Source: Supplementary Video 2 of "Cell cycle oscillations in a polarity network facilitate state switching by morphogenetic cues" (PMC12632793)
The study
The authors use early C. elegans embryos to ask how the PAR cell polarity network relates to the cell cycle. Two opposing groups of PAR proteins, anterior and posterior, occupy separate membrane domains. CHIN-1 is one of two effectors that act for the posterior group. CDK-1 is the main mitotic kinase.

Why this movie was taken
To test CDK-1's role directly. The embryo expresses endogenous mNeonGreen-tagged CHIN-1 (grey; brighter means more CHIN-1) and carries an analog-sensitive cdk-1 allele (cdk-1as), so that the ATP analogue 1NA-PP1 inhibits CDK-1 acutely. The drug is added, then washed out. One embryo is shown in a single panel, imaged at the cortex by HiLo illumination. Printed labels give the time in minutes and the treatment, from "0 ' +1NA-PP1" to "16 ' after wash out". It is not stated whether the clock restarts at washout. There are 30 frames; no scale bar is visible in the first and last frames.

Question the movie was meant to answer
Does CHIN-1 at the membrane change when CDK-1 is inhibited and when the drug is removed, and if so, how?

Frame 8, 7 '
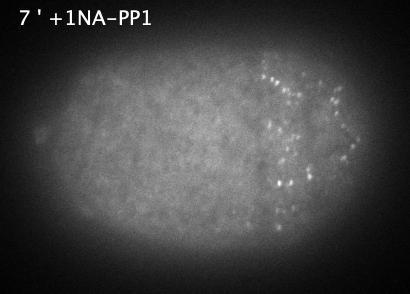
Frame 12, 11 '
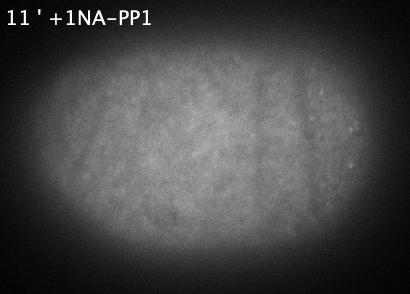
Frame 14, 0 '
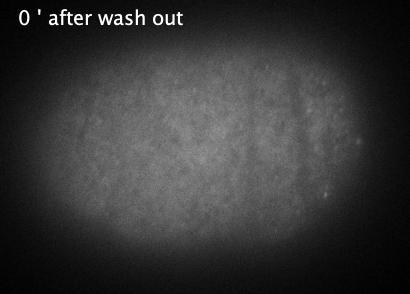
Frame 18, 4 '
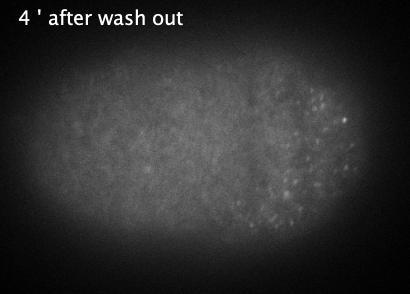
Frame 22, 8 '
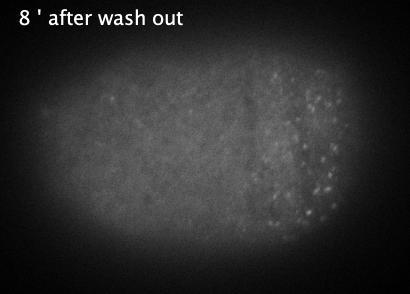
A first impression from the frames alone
An early CHIN-1 spot seems to travel toward the anterior along one flank as CDK-1 inhibition is lifted. Frames: at washout the cortex is sparse enough to follow spots, which the notes considered impossible. A lone spot on the posterior flank at 0 min lies farther forward and outward at 1 and 2 min, and a streaked spot continues the line at 3 min. Its steps are similar in size and direction. The bright pair near the pole moves much less from 1 to 2 min. By 4 min new clusters populate the flank along this path. Established: zygote cortical flow carries membrane-associated clusters. Inference: the flank extension may arise partly by transport of seeds along one side, with actomyosin flow restarting as CDK-1 activity returns, rather than only by assembly in place. Identity across one-minute gaps is not proven, and tilt of the embryo could contribute.

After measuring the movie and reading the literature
One CHIN-1 spot appears to drift forward
Just after the CDK-1 inhibitor is removed, one bright CHIN-1 spot in one worm embryo seems to slide about 4 µm per minute toward the front along one edge, which ordinary cortical flow could explain, but a single spot imaged once a minute cannot show that transport rebuilds the domain.

What cannot be shown comes first. This is one spot, three steps, one embryo and one movie. Proof of identity, of flow and of flow's cause would need second-scale imaging, a myosin marker and myosin inhibition; none is available.

The spot positions are as the first reader described. A lone bright spot on the lower posterior flank lies at (325,194), (299,205), (278,214) and (248,220) at 0-3 min after washout. Steps are 23-31 px, or 3.5-4.7 µm/min if the Methods' 0.155 µm pixel applies (inferred). Among bright spots, random placement gives such a chain in 0.6% of trials, and it is the only one in 27 four-frame windows. This depends on settings chosen afterwards: with weak spots included chance reaches 17-33%, and at a strict 5 px tolerance the chain is lost. Distance to the pole pair grows from 79 to 113 px, so a rigid in-plane shift cannot explain it; roll is not excluded. The pole pair also moves 12-14 px forward in the next minute.

The most economical reading, about 55%, is one CHIN-1 cluster carried by cortical flow. Posterior PAR-1 and PAR-2 molecules are known to ride such flow (PMC10238861). A denser, later stretch at 12-16 min shows 11 forward chains to 0 backward (permutation p 0.033). But that drift is in the middle and upper thirds; the lower third, where the early spot lay, gives 3 forward to 5 backward. Other evidence against: pooled correlation finds no motion in the lower region at frames 14-18, the last spot is a streak angled off the path, and nothing continues the line.

The wider inference is untested. Whether flow restarted with CDK-1 activity cannot be said: tests for drift already present in drug disagree (a check for; checks against). The lower flank does lead by 1-2 min, but clusters then appear in every third, and no net forward drift is found in frames 18-26. Assembly in place must account for most of the refilling (inference). In par-3 mutants CHIN-1 clusters build up even in Latrunculin A (Fig. 1d).

The paper reports and plots only loss and partial return of cluster intensity (Fig. 1f, S4d); page S16 adds normal timing. None shows motion. The two other movies opened are midsections of other proteins.

Verdict: a plausible single-spot displacement, a possible new instance of a known process, of modest interest.

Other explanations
1. Different short-lived clusters, by chance or appearing successively forward on the leading flank: about 30%. For: one spot per frame, changing brightness and shape, uneven steps, 17-33% chance rate if weak spots count. Against: 0.6% for bright spots with almost nothing else bright on that flank. A successive front of new clusters is not covered by the random-placement null.

2. Whole-embryo drift, roll or tilt, or relaxation after buffer exchange: about 12%. For: the wash draws fluid through by capillary action and the image jumps at frames 13-14. Against: the spot-to-pole distance grows 34 px in 2 min, which rigid in-plane motion cannot do; the outline moves far less. Out-of-plane roll of a curved surface and local shape change are not excluded, and yolk texture could not be tracked.

3. Debris or a fluorescent granule: about 3%; no second channel to test it.

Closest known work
Nearest opened: PMC10238861 (passages). Same: single molecules of posterior PAR-1 and PAR-2, and of PAR-6, are carried anteriorly by cortical flow at similar speeds in the zygote. Differs: fast tracking with myosin flow fields, polarity establishment, no CHIN-1, no CDK-1 washout. What is left as new: only that a CHIN-1 spot may do the same after CDK-1 release, seen once.
PMC5563072 (opened, passages): PAR-6, PAR-3 and PKC-3 clusters move with flow in establishment, and flow ceases in maintenance. Differs: anterior PARs.
PMC4269833 (opened, passages): zygotic flow also has a small sideways chiral part, so a slanted path is not surprising. Differs: no PAR clusters.
PMC4319824 (abstract opening only): CDK-1 with B-type cyclins promotes PAR-6 stabilization; no cluster motion in what I read.
Sailer et al. 2015, cited by PMC10238861, was not found in search and not read.

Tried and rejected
Texture correlation for yolk or cytoplasm motion: scattered displacements, so whole-embryo motion could not be measured this way.
Regional spot-displacement matching: peaks mostly close to non-adjacent controls, with higher excess in frames 27-29 of the lower region, (-16,-6) and (-22,-8) at frames 28 and 29; not confirmed by the linked chains there.
Drift already in drug: pairwise correlation hints at it on the upper flank; pooled correlation gives (-22,-4) middle (p<0.01) and (-26,-12) upper (p 0.003) for frames 1-5, but not lower. Linked chains do not agree: 38 anterior to 41 posterior in frames 1-9; 7 to 3, permutation p 0.14, in frames 1-5, and 6 to 12, p 0.95, in frames 3-8. Unproven either way.
Late drift as a positive case: pooled correlation finds it weakly in the middle (-8,-4), p 0.033, and not in the lower third. Permuted frame orders give 23:18 and 13:14 against 38:19 in true order.
Streak as motion blur: rejected by its angle.

